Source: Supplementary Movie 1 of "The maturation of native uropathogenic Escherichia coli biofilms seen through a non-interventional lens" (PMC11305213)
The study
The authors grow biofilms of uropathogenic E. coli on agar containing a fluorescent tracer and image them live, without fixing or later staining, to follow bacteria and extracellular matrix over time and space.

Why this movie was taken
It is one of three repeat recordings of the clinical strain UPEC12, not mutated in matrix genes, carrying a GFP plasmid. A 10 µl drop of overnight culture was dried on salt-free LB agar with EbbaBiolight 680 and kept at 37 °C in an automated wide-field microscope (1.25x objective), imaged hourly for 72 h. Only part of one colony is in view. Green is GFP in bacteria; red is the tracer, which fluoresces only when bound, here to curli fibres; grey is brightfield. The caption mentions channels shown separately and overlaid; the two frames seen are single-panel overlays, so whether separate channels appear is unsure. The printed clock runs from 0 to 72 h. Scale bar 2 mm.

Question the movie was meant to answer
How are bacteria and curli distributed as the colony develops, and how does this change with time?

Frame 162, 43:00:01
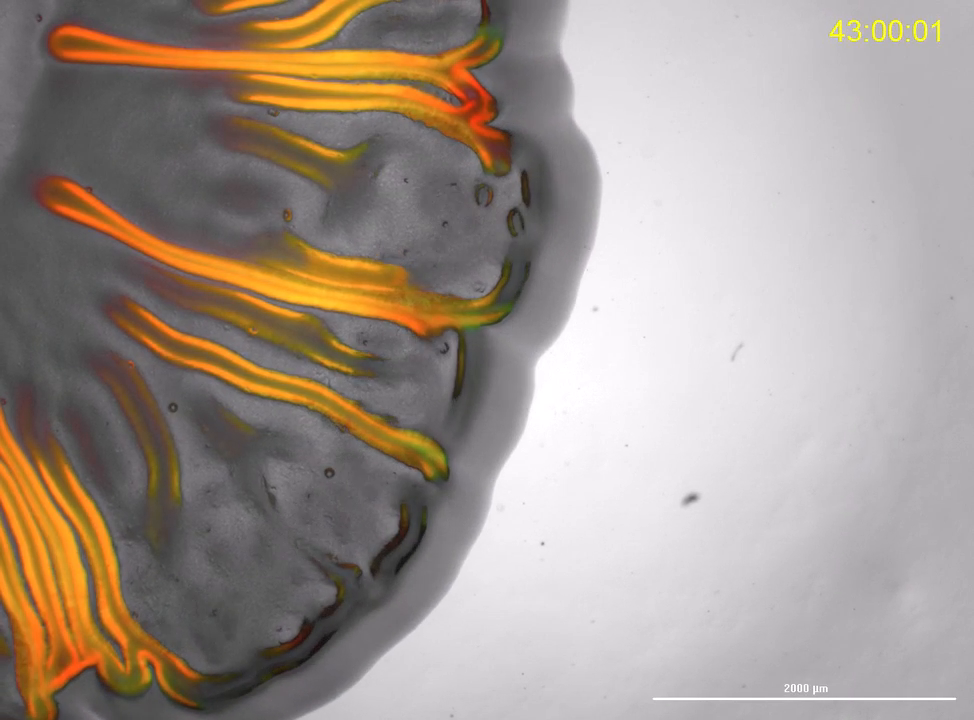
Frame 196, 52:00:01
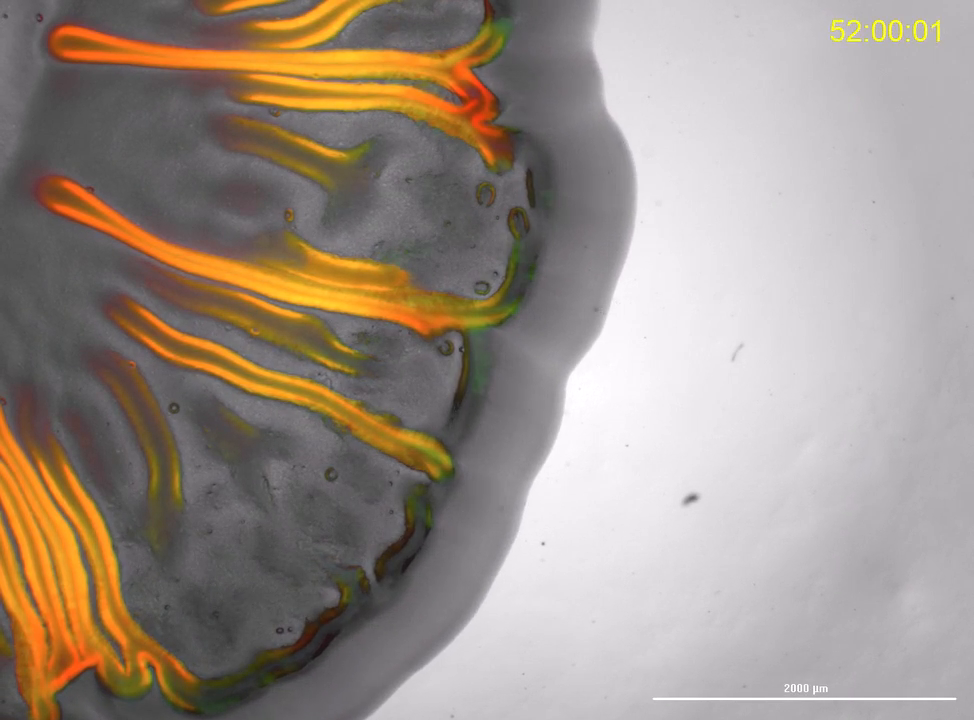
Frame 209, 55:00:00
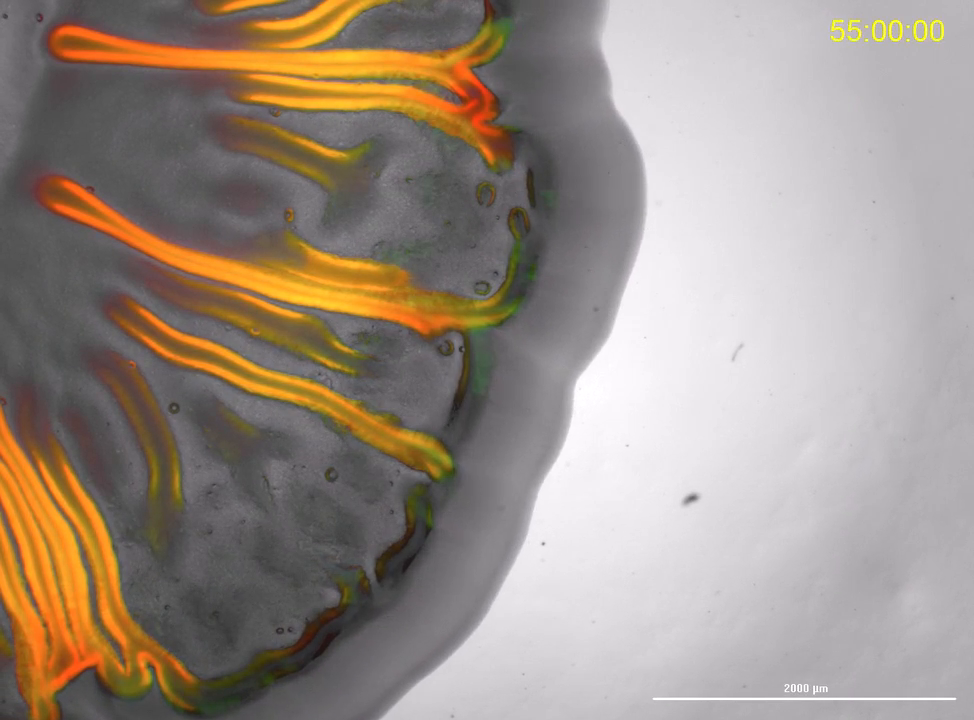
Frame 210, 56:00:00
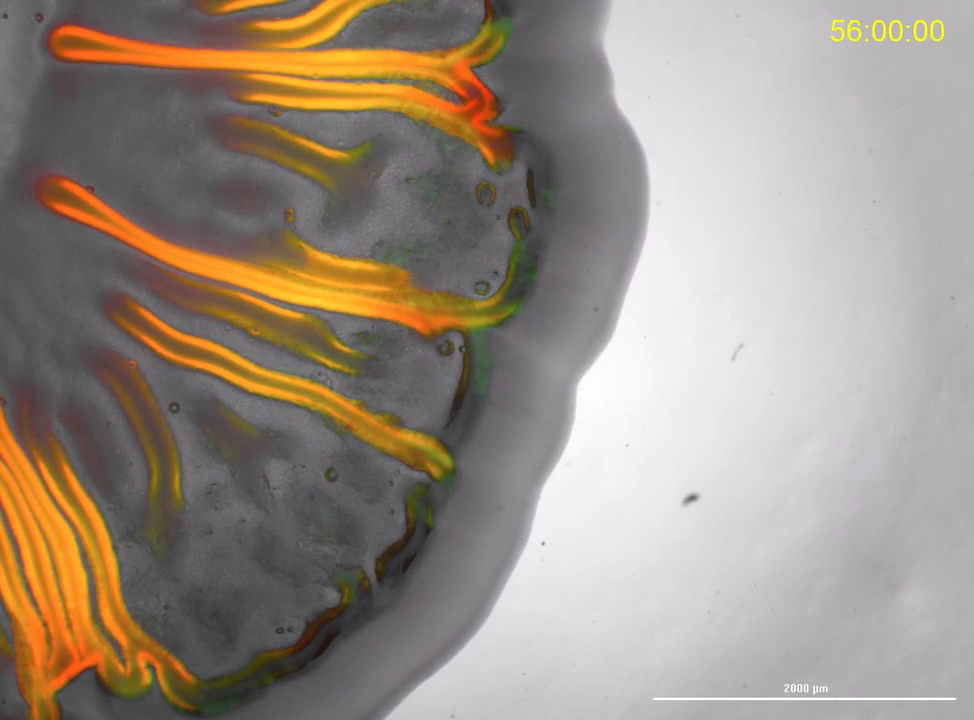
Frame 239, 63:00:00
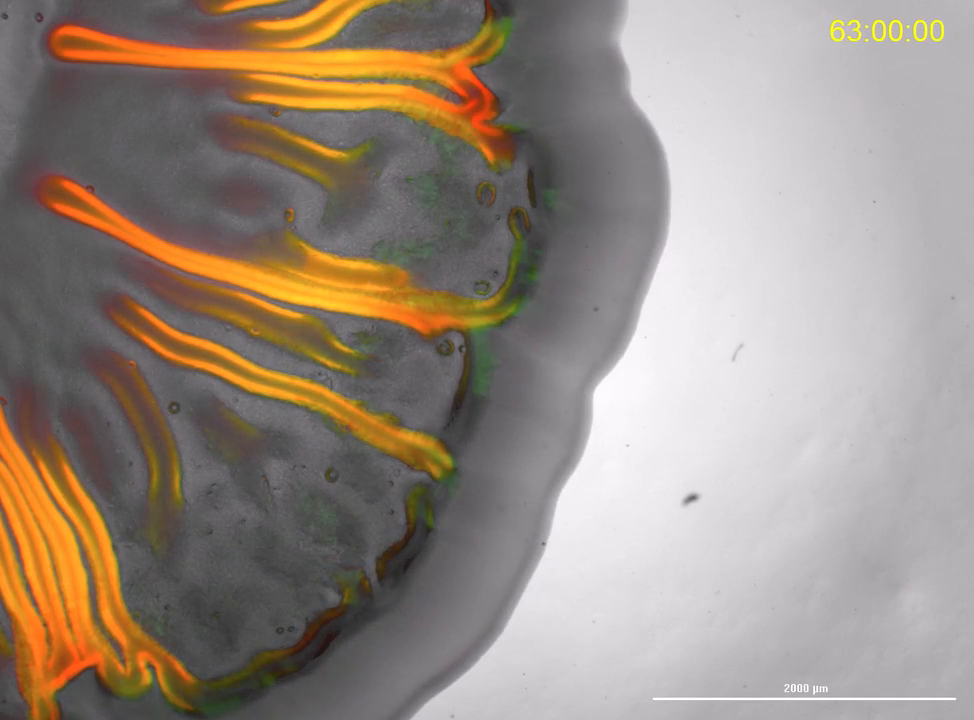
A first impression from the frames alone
The rim-parallel fold belt forms close to the biofilm's former edge. Seen: the steep dark rim of about 24-25 h is replaced by 28-29 h with a pale outer apron. Arcs and loops that appear from about 34-37 h lie close to where the rim stood around 28-30 h, and they stay there while the apron grows smooth for the rest of the movie. Inference: the folds may mark a step in thickness, stiffness or matrix content between two growth phases, rather than only a turn from circumferential to radial compression. The edge would then leave a mechanical scar that later buckles. The original drop edge, from just inside which the first radial folds run, could be an earlier case of the same rule. A simple scaling of compression with distance from the rim would not predict a belt that stays at an abandoned edge.

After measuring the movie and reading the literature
Late biofilm folds line its former edge
In one of three recordings clearly, and in a second in patches, late folds running along the rim of an E. coli biofilm formed about where its edge had stood at 27-34 hours, close to where the curli-rich region gives way to a smooth fringe; the third recording showed no such belt.

The causal tests were not possible: no height, stiffness or mutant time-lapse exists here, and one of three colonies goes against the general claim. What can be shown is where and when the folds form.

A drop of uropathogenic E. coli first spreads as a curli-making disc with radial folds and later as a smooth apron. The first reader noticed late folds parallel to the rim, near a rim position the colony had already left. In this movie that is real. I outlined the colony each hour and labelled each pixel with the hour the edge first crossed it. Searching the zone crossed between 15 and 41 h, radial curli folds excluded, places the fold line at a median edge hour of 28.6. About 45 of 57 angles (79%) fall in 27-34 h, against 19% by chance; these angles sample only a few folds. A separate map of newly dark area peaks at 29-33 h. After 46 h the belt barely moves while the edge leaves it behind, although some folds drifted outward about 0.1 mm before that. Focus, background and splices do not explain it.

The repeats narrow the claim. Movie 3 has patchy arcs at 45 of 79 angles, median edge hour 28.4. Movie 2 grows an apron and slows in the same way but shows no belt: 0 of 52 detections in 27-34 h, though the detector locked on to the current edge there, so this rests mainly on looking. Leaving an edge behind is not enough. Edge speed falls gradually, from about 90 to 33 um per hour between 21 and 33 h, so a sharp growth step is not shown. Belt shape does not date it either; later edges fit slightly better.

The simplest reading is that the belt is the margin of the curli-rich sheet. The source reports an outer region with little curli after 24 h and a sharp outer limit of curli; its figures show a raised border and an upturned lip at 72 h. Loss of radial stress relief once an apron lies outside (from PMC6453567) could make that margin buckle. This is inference. The old rim may instead persist as the fold wall, but forward tracking reaches the belt at only 56% of angles here and 33% in movie 3. The drop-edge analogy is not supported.

The figures I opened hint at the belt without describing it; Fig 4's stills jump from 24 to 72 h. Fig 2, Fig 5 and the supplementary images stayed unopened. Nearest opened work is PMC6453567; what may be new is rim-parallel folding at a former edge, seen in two of three colonies.

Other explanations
(1) The steep 20-25 h rim itself persists as the outer wall of the fold. For: kymographs look continuous; forward tracking from the 25 h rim ends within 40 um of the belt at 56% of angles in main. Against: 44% miss in main and 67% in movie 3; darkness fades around 31 h before returning; in movie 2 tracking 'succeeds' at 77% with no belt, because its target there is the apron edge. About 35%; not exclusive. (2) A discrete growth step scars the edge. Against: speed falls gradually (main 90, 64, 55, 42, 33 um/h at 21, 24, 27, 30, 33 h) and similarly in all three movies, including the one with no belt. About 10% as sufficient cause. (3) Folds at a fixed distance from the moving rim. Against: nearly stationary after 46 h while distance to the edge rises from 0.4-0.6 to 0.9-1.0 mm. A one-off turn from circumferential to radial compression at the matrix margin is not excluded and is part of the best explanation. (4) Focus or display change. Against: background within 2-3 grey levels, interior sharpness 6.5-7.6 over 36-48 h without a jump. About 3%. (5) Drop edge as an earlier case: folds there are radial, not rim-parallel, and extend inward as well as outward; not supported.

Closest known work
Nearest opened: PMC6453567 (passages): V. cholerae biofilm wrinkling and delamination from growth mismatch; radial stress partly relieved at the advancing rim, tangential not, hence radial features. Same: folding of a matrix-rich colony on agar. Left as new: rim-parallel folds dated to a former edge inside a smooth apron; not in the passages I read. PMC11305213 (opened): same data; has the curli limit and post-24 h outer region, no belt described. PMC8605384 (opened, passages): Salmonella on the same tracer agar; matrix folds attributed to buckling; the edge grid point was not presented because GFP is randomly lost there. PMC3936827 (opened, passages): E. coli 'corona' inside semisolid agar on plastic; a different structure. Abstract openings only: PMC8579398 (E. coli buckles and agar water), PMC6119863 (matrix only in the upper layer), PMC9208754 (adhesion and wrinkling).

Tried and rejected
Within-movie link of rim darkness to later belt darkness (radial folds excluded): rho 0.35 in main, 0.16 not significant in movie 3, 0.59 in movie 2 where there is no belt; uninformative, and angles are not independent. Choosing the edge hour by shape: no optimum near 28 h; in main later edges fit slightly better, and in movie 3 residuals are 26-39 um at all hours and for a circle. Forward tracking: within 40 um at 56% main, 33% movie 3, 77% movie 2 (target there the apron edge); weak. Backward tracker: its speed limit and edge clamp make convergence on the edge at 24-25 h nearly automatic; not used as evidence of origin. New darkness at 41-44 h: the moving edge. Drift in movie 3 unreliable because of a fixed bright speckle pattern; a front segmentation error there lies outside the belt.

